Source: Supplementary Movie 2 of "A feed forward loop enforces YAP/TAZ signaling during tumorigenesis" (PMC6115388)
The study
The authors ask which kinases influence where the transcriptional regulators YAP and TAZ sit in human cancer cells, and test what the kinase NUAK2 does in the Hippo pathway, in which LATS kinases phosphorylate YAP.

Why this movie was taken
It is one of a pair, with wild-type YAP in the other movie. MDA-MB231 human breast cancer cells stably express Clover-YAP 5SA (green), fluorescently tagged YAP mutated at all five serines that LATS phosphorylates. Cells were filmed live on a spinning disc confocal (×40) before and after addition of WZ4003, a NUAK1/2 kinase inhibitor. The methods say SiR-DNA was added to show nuclei; only green is visible in the cell frame supplied. A text card opens the movie, reading "MDA-MB231 Clover-YAP 5SA, No treatment". Images every 10 min for 2 h; the file has many repeated frames. Scale bars 25 µm; red clock at top right, whose zero point is not stated.

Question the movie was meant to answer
How is Clover-YAP 5SA distributed between nucleus and cytoplasm before and after the inhibitor is added, and does this change?

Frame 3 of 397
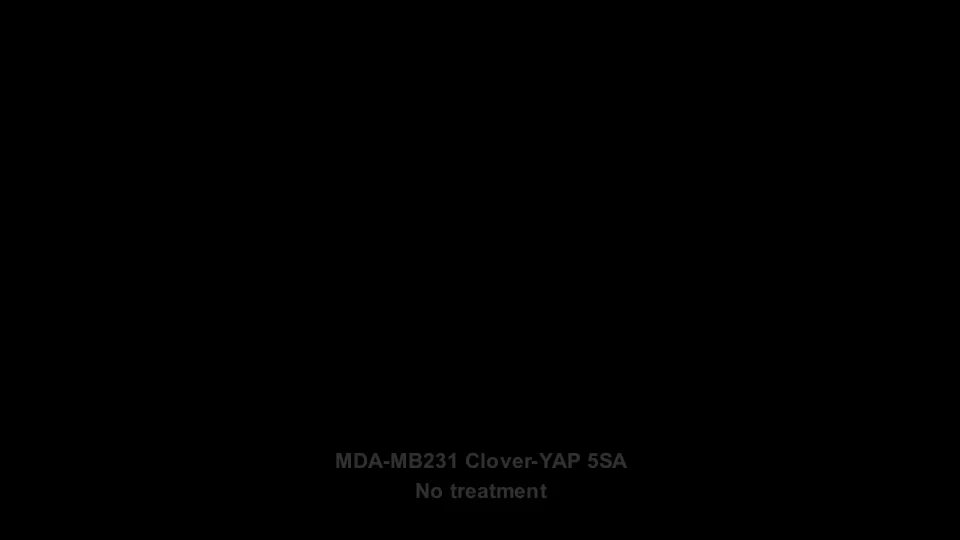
The system is the Hippo pathway in MDA-MB231 breast cancer cells, read through where YAP sits. YAP shuttles between cytoplasm and nucleus, where it joins TEAD factors to switch on growth genes. From other work, LATS kinases phosphorylate YAP on five serines: phospho-S127 binds 14-3-3 and favours a cytoplasmic position, while phospho-S381 promotes degradation. These cells have lost NF2, an upstream regulator of LATS (PMC6240092), so their Hippo restraint is probably altered already. NUAK kinases phosphorylate MYPT1, which limits myosin phosphatase and supports actomyosin tension; in liver cancer cells, depleting NUAK2 lowered that tension and moved YAP toward the cytoplasm (PMC6240092).

WZ4003 should therefore push wild-type YAP outward if NUAK acts through LATS. Clover-YAP 5SA cannot be phosphorylated at those sites, so it should stay put; if it left the nucleus, a LATS-independent route or an off-target effect would be likely. In fibroblasts YAP crosses the nuclear envelope on a scale of a minute or so, 5SA included (PMC6035388), so two hours should be long enough to reveal a shift.

The cells' current state is still unknown: this frame is only the title card fading in, labelled "No treatment", and no cell or Clover signal appears even when brightened. It establishes that the untreated baseline comes first; I would expect mainly nuclear 5SA, but that is prediction.

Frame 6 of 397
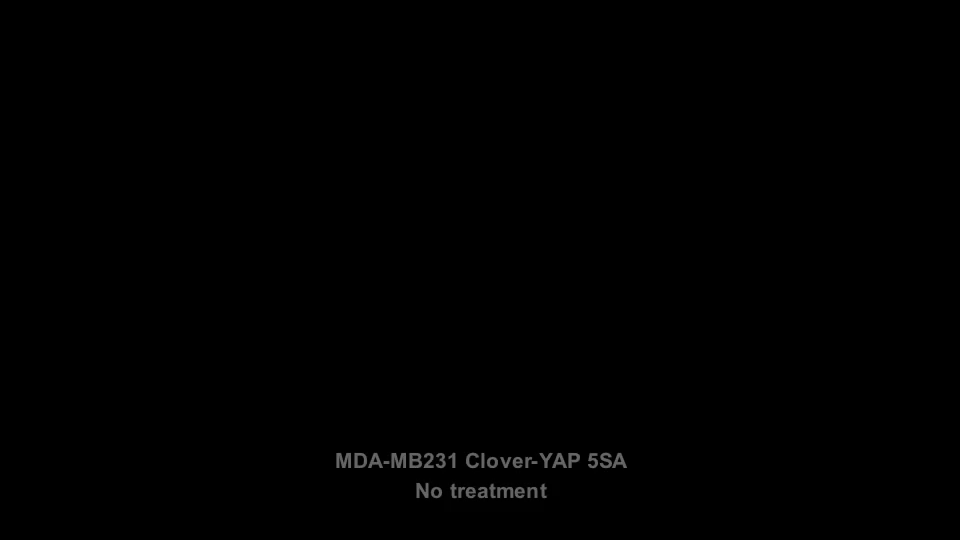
The cells' state is still unseen: the "No treatment" card is only growing brighter, with no cell or Clover-YAP 5SA signal behind it, so this interval says nothing about where YAP sits or how it moves. The brightening is editing, not a rise in reporter.

What matters when cells appear is the untreated nuclear-to-cytoplasmic ratio in each one. Because 5SA escapes LATS control, any cytoplasmic pool at baseline would have to come from something else, probably ordinary nuclear export, limited TEAD binding sites or overexpression. That starting ratio, rather than total brightness, is what the WZ4003 phase should be compared with, since bleaching or protein turnover could dim both compartments without any relocation.

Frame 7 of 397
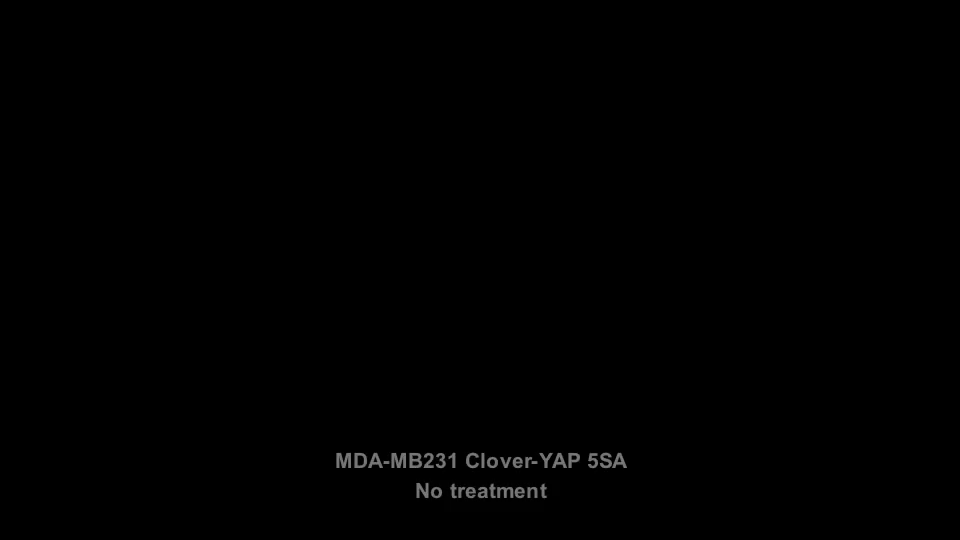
The cells have not come into view yet: only the "No treatment" card is present, slightly brighter than before, and no Clover-YAP 5SA signal lies behind it. No biological time can be read from this interval, so the baseline distribution of 5SA and its response to WZ4003 both remain open.

One caution to my earlier reasoning: the 5SA mutant tests only whether the five LATS-target serines are needed for YAP to move. If 5SA holds its position while wild-type YAP leaves the nucleus, that would fit NUAK acting through LATS, but another kinase using the same serines could give the same result. Strongly nuclear 5SA at baseline would also leave little room to detect any further nuclear gain, though a loss would still be visible.

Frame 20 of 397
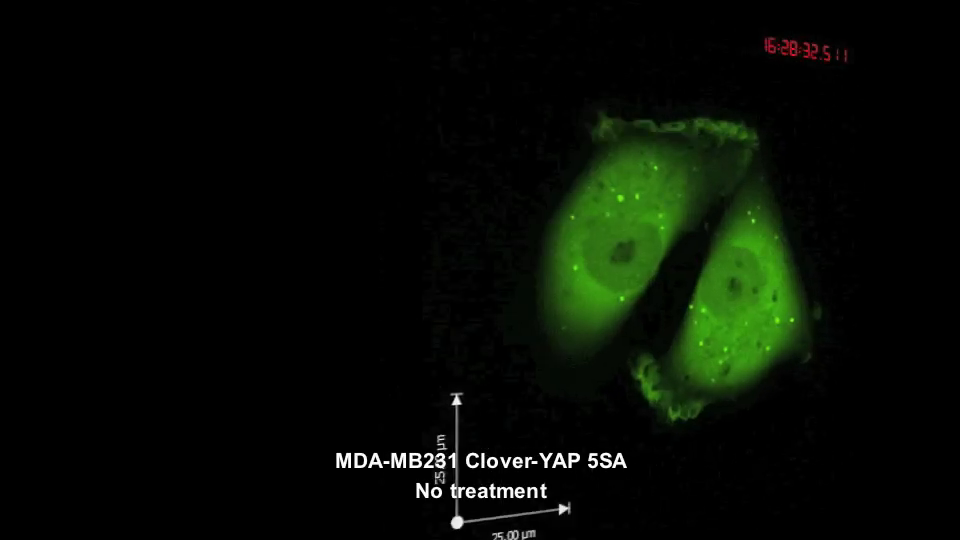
The two untreated cells hold Clover-YAP 5SA in both compartments, but the cytoplasm is brighter than the nucleus. Each nucleus is a dimmer oval, and the darker patches inside it are probably nucleoli that largely exclude YAP. My prediction of mainly nuclear 5SA was wrong for these cells, so there is room to detect a nuclear gain.

Since 5SA cannot be phosphorylated at the LATS sites, something else must maintain the cytoplasmic pool. Active nuclear export, too few TEAD sites for the expressed protein, or cytoplasmic partners such as angiomotins are plausible causes. The bright cytoplasmic dots could be YAP-rich assemblies, or fluorescent protein in lysosomes; this frame cannot separate them.

Both cells also have ragged, ruffle-like edges, suggesting active actin protrusion, with signal there probably reflecting folded cytoplasm. The clock stays at 16:28:32 as the image swings into view, so this is one baseline time point and no movement of YAP can be read yet.

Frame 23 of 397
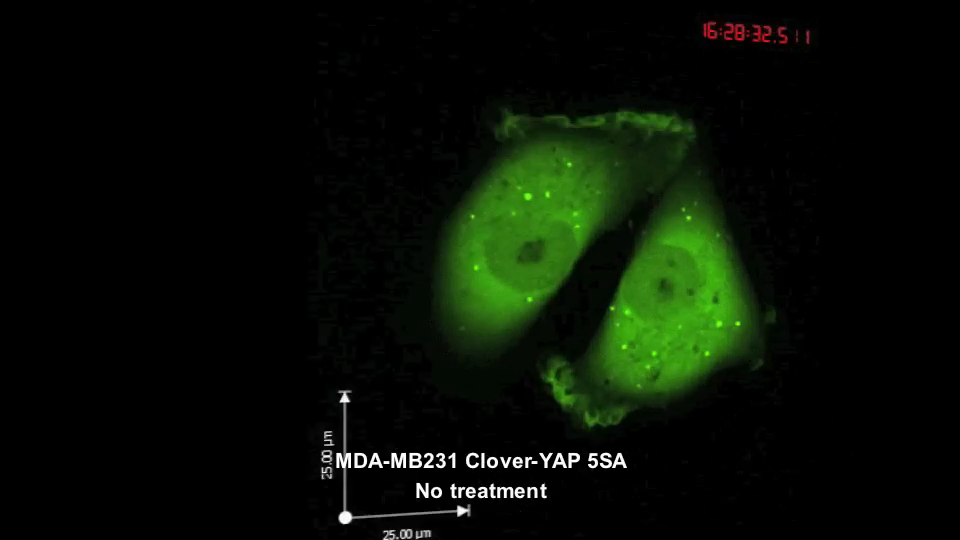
The cells have not moved on in time: the clock still reads 16:28:32 as the picture turns to face us, so Clover-YAP 5SA has neither entered nor left the nuclei, and the apparent shift and widening of the cells is not migration or spreading. The flatter view supports the baseline reading, with 5SA dimmer in both nuclei than in the surrounding cytoplasm, and the nuclear borders clear.

The nuclear pool is still substantial, so the 5SA mutation has not kept YAP out of either compartment; probably import and export are running together, though a still image cannot show that traffic. Some light from cytoplasm above and below each nucleus may inflate its signal. The small dark holes in the cytoplasm are probably vacuoles or lipid droplets that exclude the protein. They are distinct from the bright dots, whose identity remains open.

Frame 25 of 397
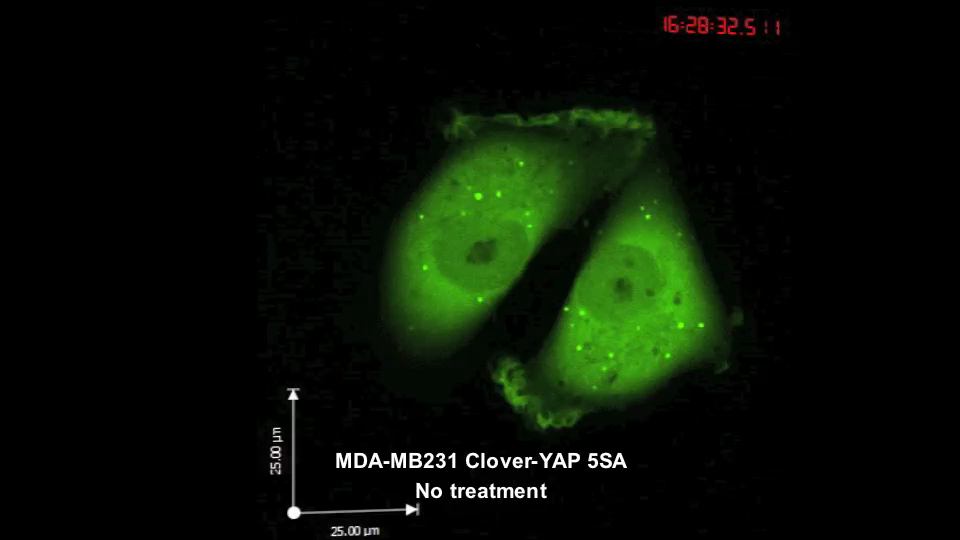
The cells are still at the same untreated instant: the clock reads 16:28:32 throughout while the picture finishes swinging round, and the cytoplasmic dots, nucleoli and ruffles keep their places relative to one another. Clover-YAP 5SA has therefore not been seen to move, and its nuclei remain dimmer than the cytoplasm around them in both cells.

The baseline does show how cell shape affects the reading. Behind the wide ruffled edge of the more elongated, oval cell, the cytoplasm is much fainter than around the nucleus, probably because the cell flattens there into a thin lamella, not because YAP is excluded. Each nucleus is therefore best compared with the thick cytoplasm beside it, since spreading or contraction after WZ4003 could alter local brightness without any YAP crossing the nuclear envelope. NUAK's known link to actomyosin makes such a shape change plausible, but none is visible yet.

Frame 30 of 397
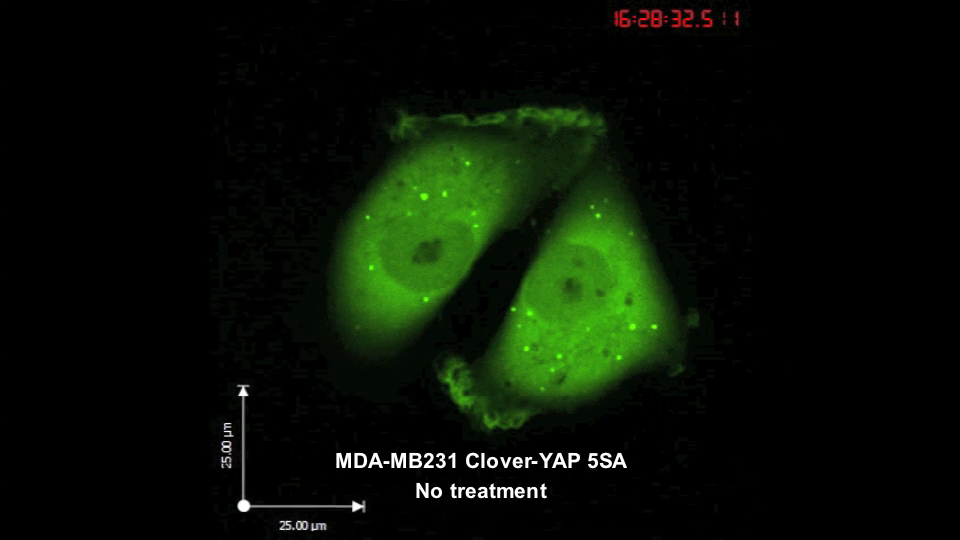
The cells are still at the untreated instant 16:28:32, and Clover-YAP 5SA has not redistributed: both nuclei remain dimmer than the adjacent cytoplasm, with nucleoli, dots and ruffles in the same arrangement. The whole field slides and comes to rest, so the pair's displacement is not migration, and the finer grain in the latest view is not new structure in the cytoplasm.

The sharp nuclear outlines do suggest that the envelope is maintaining a real concentration difference. Clover-YAP should be roughly 80 kDa, probably too large to diffuse quickly through nuclear pores, so its nuclear level should depend mainly on carrier-assisted import and export and on retention at each side. That makes a change in transport or binding the likeliest basis for any later shift after WZ4003, but one time point cannot show whether this baseline is itself steady.

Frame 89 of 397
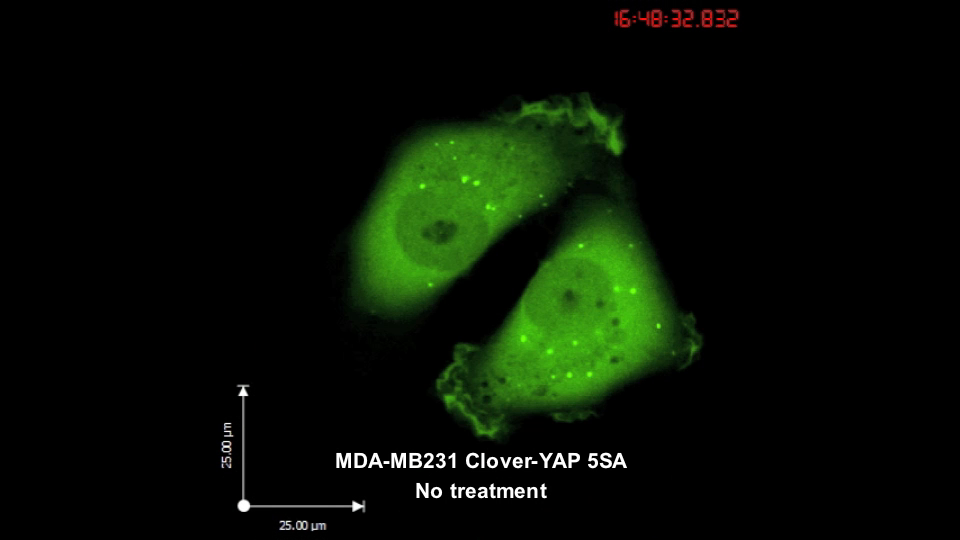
Over 20 minutes without drug, the cells keep remodelling their edges and shape while Clover-YAP 5SA holds its distribution: both nuclei stay dimmer than the cytoplasm beside them, with their nucleoli still dark. The baseline therefore looks steady so far, probably because import, export and binding are in balance. Motility and YAP position are at least partly separable here.

The more elongated cell migrates toward its ruffled edge: its tail draws in and its nucleus advances several micrometres, while its neighbour's nucleus moves much less. Its wide ruffle first shrinks to a shorter stretch at the leading corner, then builds up there, which suggests actin assembly becoming focused at that site. The neighbour enlarges ruffles at its corners and adds a small one along its lower margin.

The cytoplasmic dots rearrange between time points, so many are probably mobile; vesicles or movable condensates would both fit. Such untreated shape change means later ruffling or retraction alone cannot be credited to WZ4003.

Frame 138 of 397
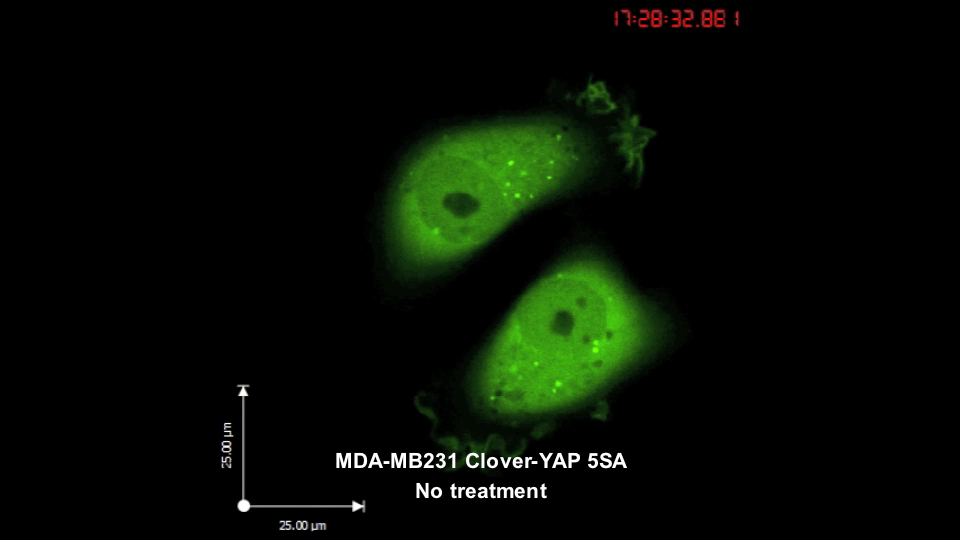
The cells keep crawling without drug, and after an hour Clover-YAP 5SA still shows no clear relocation. Both nuclei stay dimmer than the adjacent cytoplasm, but the contrast has narrowed, so my "steady" baseline needs softening. In the more elongated cell the nuclear signal rises from about 0.8 to 0.9 of its cytoplasm, already by 16:58; in its neighbour it stays below 0.8 until 17:28, then reaches about 0.9. A higher optical section would explain this better than import. The bright bodies shrink by about 30% in area from 16:48 to 17:28 while their mean Clover signal holds, the nucleoli sharpen and the margins blur. That steady mean also argues against bleaching, though a small nuclear gain cannot be excluded.

The cells advance in roughly opposite directions. The elongated cell's nucleus moves about 7 µm toward its ruffle, and its neighbour's about 5 µm away from it, mostly early as that cell pulls in and rounds its near side. Ruffles on the neighbour's outer flank return and then fade within tens of minutes; the elongated cell's ruffle wraps round its front, then breaks into tufts, probably through cycles of actin assembly and collapse. Ruffles look detached from the cell bodies, probably because they rise from a lamella too thin or too low to register.

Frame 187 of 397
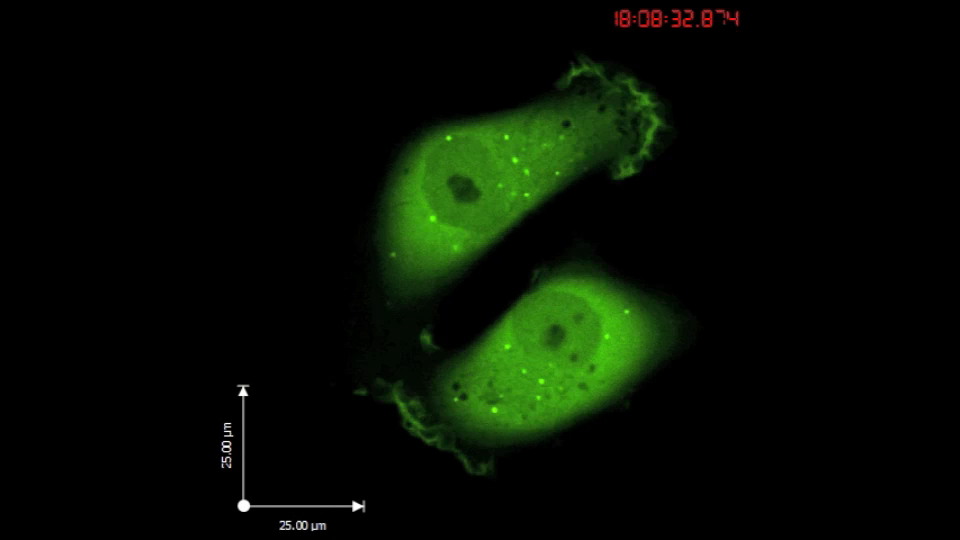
Both cells polarise further during these 40 minutes, while Clover-YAP 5SA stays lower in the nuclei than in the cytoplasm beside them. The narrowed contrast of 17:28 reverses: by 18:08 each nucleus is back near 0.8 of its adjacent cytoplasm, with a distinct border, as the bright bodies regain most of their area. Recovery alongside apparent cell size points to the height of the optical section, not to the start of nuclear accumulation. The "No treatment" label fades out, but nothing marks drug addition, so I still treat this as baseline.

The elongated cell rebuilds its broken tufts into a continuous ruffled arc, and thin cytoplasm fills in behind it. Its neighbour gathers scattered ruffles first into a tuft, then a cup, and finally a broad front; its flank ruffles fade and its body lengthens that way. The nuclei move only about 3 µm, so the fronts change faster than the cell bodies. Probably Rac-driven actin assembly is concentrating at one leading edge per cell, but YAP does not visibly relocate with this reshaping.

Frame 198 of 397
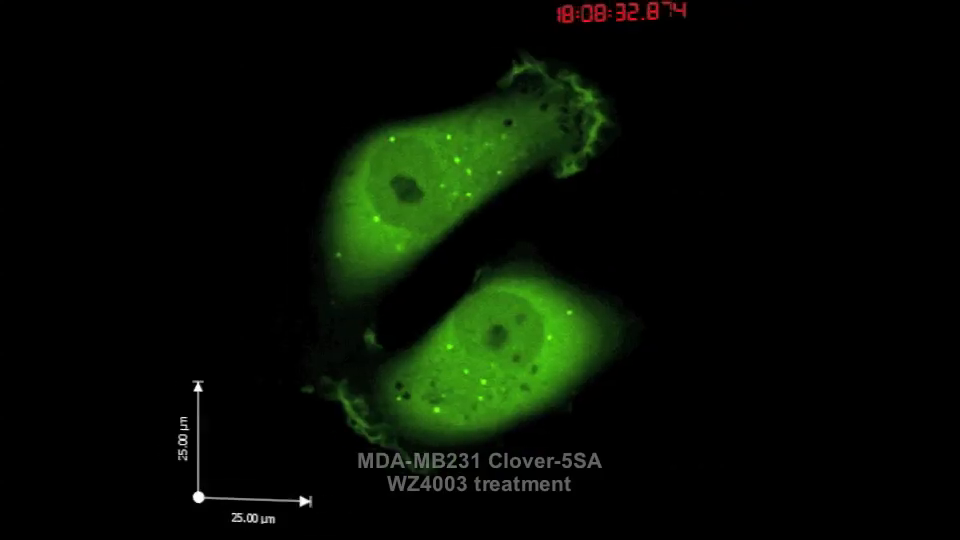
The cells have not moved on from 18:08:32, so this interval holds no drug response: Clover-YAP 5SA is still dimmer in both nuclei than in the cytoplasm beside them, and dots, nucleoli and ruffles keep their arrangement while the whole picture begins to slide and tilt. The "WZ4003 treatment" caption appears over this unchanged image, which supports reading everything up to here as the untreated baseline, 100 minutes long.

That baseline sets the test. A treatment effect on YAP must exceed the passing narrowing of nuclear contrast seen near 17:28, and an effect on ruffles must exceed their spontaneous collapse and rebuilding. From other work, WZ4003 lowers NUAK-dependent MYPT1 phosphorylation in cells, so myosin tension could probably change even where YAP 5SA, lacking its LATS sites, does not relocate. A shape change without YAP movement would therefore not show that the inhibitor failed.

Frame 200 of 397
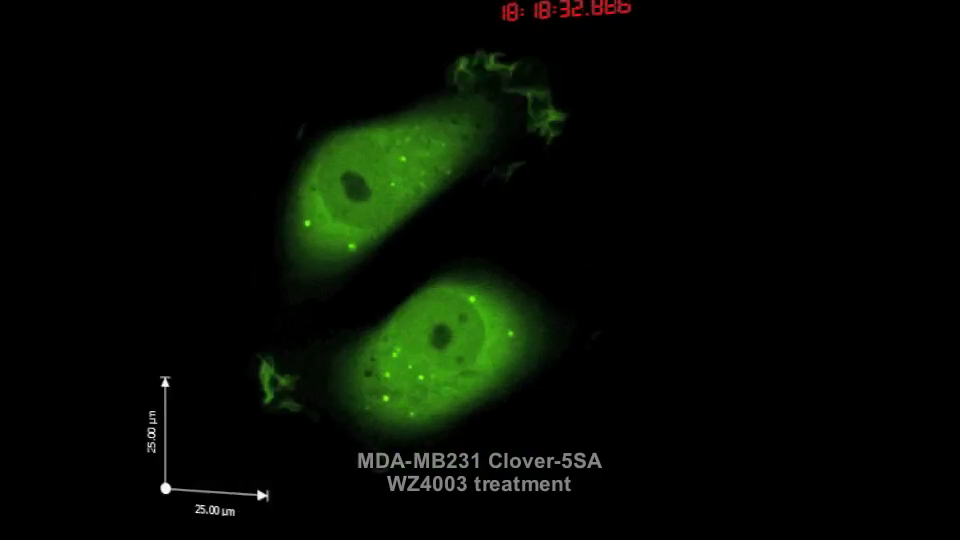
The same two cells appear ten minutes on, at 18:18, with Clover-YAP 5SA still in both compartments and the nuclei slightly dimmer than the brightest cytoplasm beside them. The WZ4003 caption does not date the drug: it was already laid over the 18:08 image, and this time point continues the same field at the same ten-minute rhythm while the picture swings away. I therefore read 18:18 as the last of the untreated series. The nuclear borders have become faint toward each cell's front, but the nucleoli are sharper and the cell margins more blurred, as at 17:28, so a section passing higher through the cells explains this better than nuclear import.

The leading edges change more. The elongated cell's continuous ruffled arc breaks into separate tufts, with a faint new wisp on its flank, while its neighbour's broad front shrinks to one compact tuft. Untreated ruffles broke up and regrew in the same way earlier, and a higher section would hide low lamella, so this looks like ordinary turnover of actin-driven protrusion and not a drug effect.

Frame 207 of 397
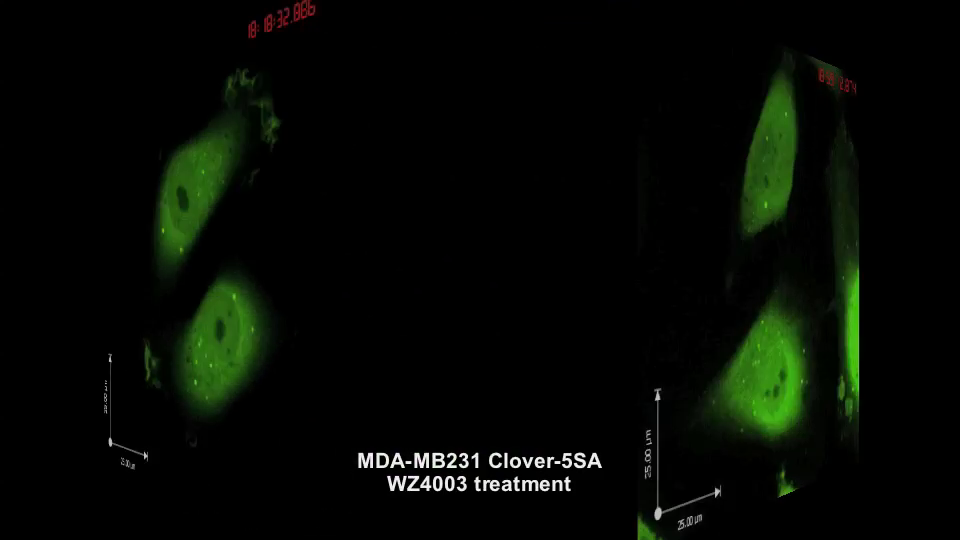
The untreated cells leave view here: the 18:18 image slides away as the end of its sequence while a separate recording enters beneath the WZ4003 caption. The baseline therefore spans 110 minutes without lasting relocation of Clover-YAP 5SA, and the loosening ruffles and fainter nuclear borders at 18:18 belong to it.

The incoming recording has a later clock, apparently near 18:59, and probably shows different cells: a narrow cell, a broader one with several nucleoli, and a much brighter neighbour cut off at the edge. In the broader cell, 5SA again seems lower in the nucleus than in the adjacent cytoplasm; the narrow cell's nuclear border is too indistinct to judge at this angle. Differences from the earlier pair could reflect expression level, shape or crowding rather than NUAK inhibition, so the fair test is each new cell against its own first time point.

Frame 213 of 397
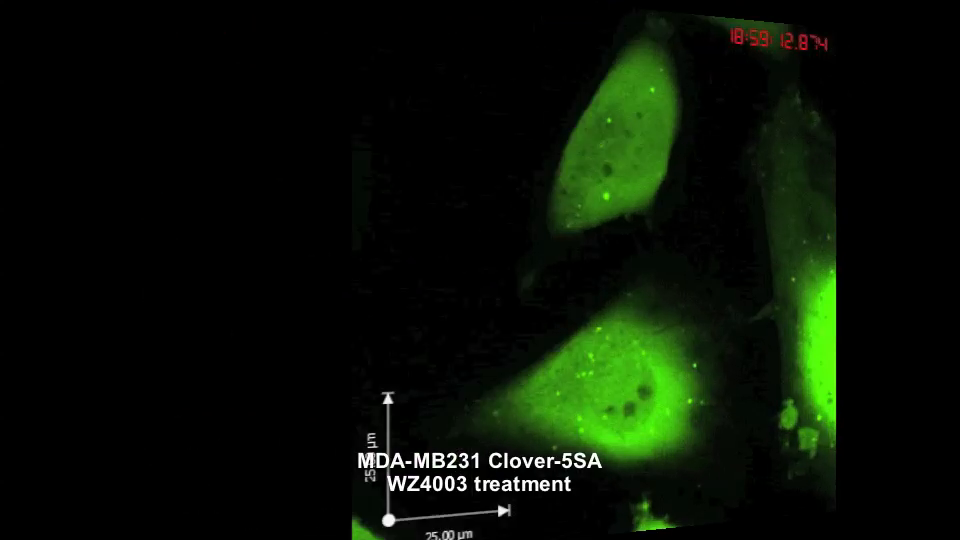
The cells are held at one instant, 18:59:12, while their picture turns to face us, so Clover-YAP 5SA has not moved; the apparent broadening is not spreading. This is almost certainly a different field from the untreated pair: the broader cell has three nucleoli and neither shape matches.

In that cell, 5SA fills the nucleus but is brighter in the cytoplasm curving around its nucleolar side, much like the untreated cells; on the opposite side the border fades. The narrow cell looks nearly even across nucleus and cytoplasm, perhaps from a truly balanced distribution or from light above and below the nucleus. The very bright neighbour, probably a higher expresser, is too saturated to judge.

If WZ4003 went in during the 40 minutes after 18:18 that have not been shown so far, this could already be a treated state. My within-cell comparison would then miss any early shift, although the broader cell gives no sign of a large one.

